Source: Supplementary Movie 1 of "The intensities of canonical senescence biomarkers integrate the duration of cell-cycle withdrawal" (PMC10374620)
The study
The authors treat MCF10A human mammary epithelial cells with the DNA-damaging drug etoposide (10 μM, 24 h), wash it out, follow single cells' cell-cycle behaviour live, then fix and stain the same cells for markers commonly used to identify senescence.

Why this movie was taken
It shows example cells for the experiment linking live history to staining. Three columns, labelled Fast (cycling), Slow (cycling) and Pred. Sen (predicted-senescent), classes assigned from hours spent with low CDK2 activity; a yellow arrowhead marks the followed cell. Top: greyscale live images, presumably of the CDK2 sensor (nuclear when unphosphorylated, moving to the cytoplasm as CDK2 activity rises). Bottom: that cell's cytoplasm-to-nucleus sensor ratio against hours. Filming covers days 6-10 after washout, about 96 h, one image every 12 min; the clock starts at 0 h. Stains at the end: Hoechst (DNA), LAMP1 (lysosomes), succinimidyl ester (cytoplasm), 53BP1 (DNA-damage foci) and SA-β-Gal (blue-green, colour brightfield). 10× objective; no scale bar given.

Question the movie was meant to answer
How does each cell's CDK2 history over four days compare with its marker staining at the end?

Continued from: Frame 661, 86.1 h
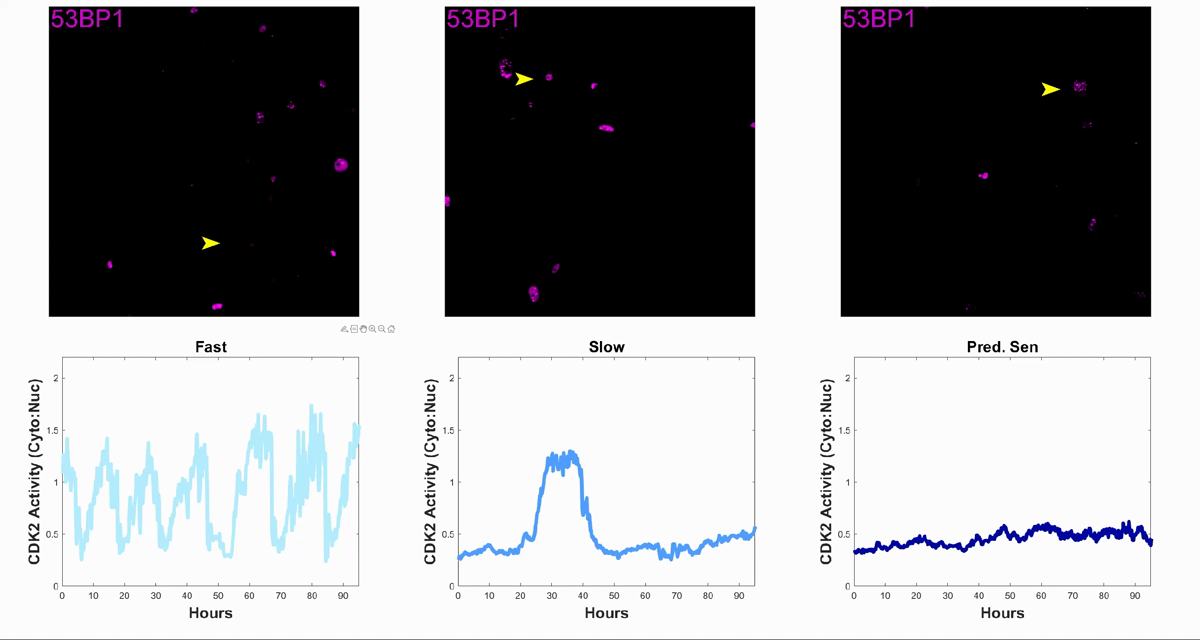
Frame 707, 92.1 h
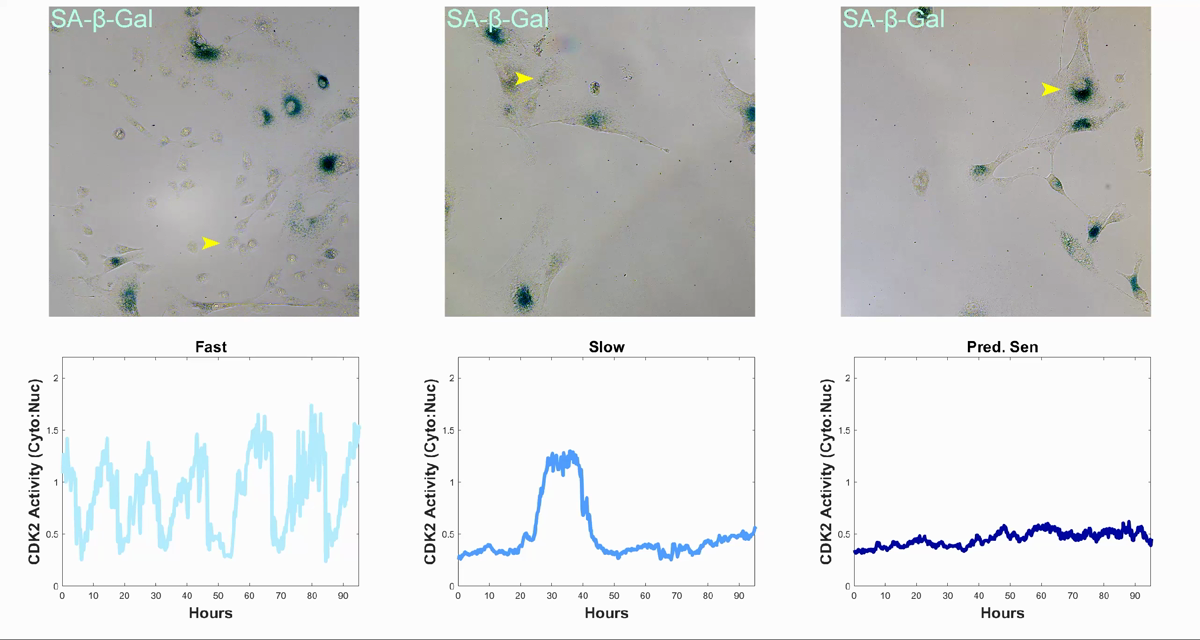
The predicted-senescent cell has enough lysosomal β-galactosidase to give strong SA-β-Gal staining, packed in a dark crescent beside its nucleus. The assay runs at about pH 6, where this lysosomal enzyme works poorly, so strong product usually means abundant enzyme (PMC9599972). It lies in the same perinuclear region as the LAMP1, supporting lysosome build-up during at least 95 h without division. The fast cell is essentially unstained, and the slow cell's daughter shows at most faint granules despite intermediate LAMP1, so some 55 h of low CDK2 has not yet carried it into visible staining.

In these three cells SA-β-Gal lags LAMP1 and does not track 53BP1, which also marked the daughter. Among neighbours the rule is looser: staining rises about equally with LAMP1 and 53BP1, the compact LAMP1-bright neighbour is almost unstained, and one strongly stained cell beside the predicted-senescent cell had only weak 53BP1. Enzyme level, lysosome amount and visible damage can therefore separate. SA-β-Gal probably reports accumulated time without division rather than irreversible commitment, but three followed cells cannot establish thresholds or prove permanence.

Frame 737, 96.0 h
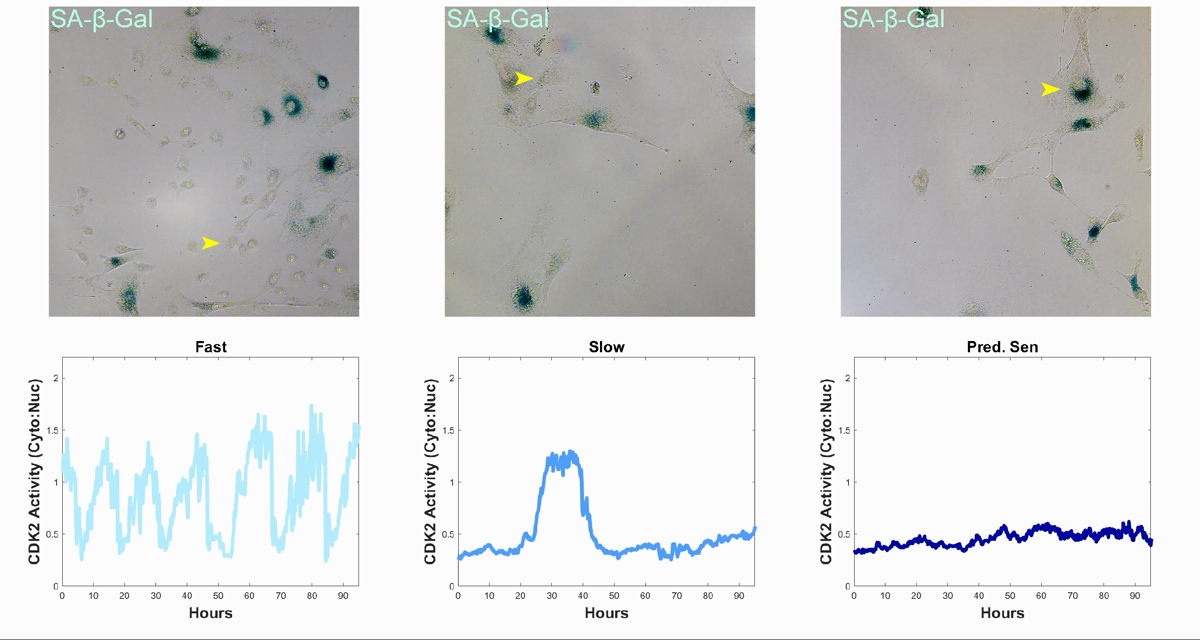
Nothing changes in these fixed cells: the SA-β-Gal image and the completed CDK2 histories are simply held, so no further staining or recovery can be read here.

Taken together, the three cells' endpoints follow how long each went without dividing. The fast lineage, with six divisions, ends small, with little LAMP1, 53BP1 or SA-β-Gal. The slow lineage, which divided once, keeps dense 53BP1 and intermediate LAMP1 but almost no SA-β-Gal. The predicted-senescent cell, never above a ratio of about 0.6, is large and positive for all three markers. Growth and lysosome production without dilution by division probably explain much of this gradient, while unrepaired damage may sustain p21.

The slow cell's final ratio exceeded the predicted-senescent cell's, yet both were low, so neither CDK2 at one moment nor 53BP1 alone recovers history. Permanence remains untested, because fixation ended any chance of later re-entry.

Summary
Etoposide-induced breaks activate p53 and p21, which restrains CDK2; cells that lose enough p21 can switch CDK2 on and divide. Times follow the movie's clock, which starts six days after washout.

The fast cell's CDK2 ratio oscillated between about 0.3 and 1.4-1.7. It visibly rounded and split into two daughters six times, near 4.4, 18, 31, 46, 67 and 84 h, each with a CDK2 fall. A roughly 7 h pause after 47 h was reversible. The slow cell stayed low for about 24 h, switched on by 29 h and divided near 40 h. Its tracked daughter then stayed low, creeping to 0.55 by 95 h, and roamed until about 71 h before settling beside a large-nucleus cell. The predicted-senescent cell stayed between about 0.33 and 0.6 throughout and never divided.

After fixation, the fast cell was small and nearly marker-negative. The slow daughter had dense 53BP1 and intermediate LAMP1 but almost no SA-β-Gal. The predicted-senescent cell was large, with about three times the nuclear area, and positive for all three, probably because lysosomes accumulated undiluted by division.

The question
The movie answers this clearly for these three cells, but only partly as a general rule. Six divisions ended with almost no marker signal, one division with 53BP1 and moderate LAMP1, and 95 h of low CDK2 with strong LAMP1, 53BP1 and SA-β-Gal. The completed traces appear from the 64.7 h frame, LAMP1 in the 80.1 h note, 53BP1 in the 86.1 h note and SA-β-Gal in the 92.1 and 96.0 h frames. Lysosomal markers followed time without division better than final CDK2, which was low in two cells. One chosen cell per class cannot give thresholds, overlap or error rates, and fixation leaves permanence untested.

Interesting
The slow cell's daughter had 53BP1 across most of its nucleus after some 55 h of low CDK2. Damage passed through mitosis may have re-imposed p21. The signal is clear, its cause uncertain. Live 53BP1 and p21 reporters, followed from mother to daughters, would test this.

The predicted-senescent cell's CDK2 ratio drifted from 0.33 to about 0.6 without switching, while the slow cell switched on from roughly 0.5. Its threshold may be higher, or its flattening, seen as its perinuclear signal spread, may bias the ratio. The drift is clear, its meaning uncertain. A CDK2-insensitive sensor mutant, or p21 depletion during the drift, would separate these.

The markers sometimes disagreed: a strongly SA-β-Gal-stained neighbour of the predicted-senescent cell had weak 53BP1, and a compact neighbour with equally bright LAMP1 had almost no SA-β-Gal. Lysosome amount, enzyme level and visible damage may build up and fade at different rates. Confidence is moderate, because weak foci are easily missed at 10×. Tracking all neighbours, counting foci at higher magnification and matching cells for size would test it.

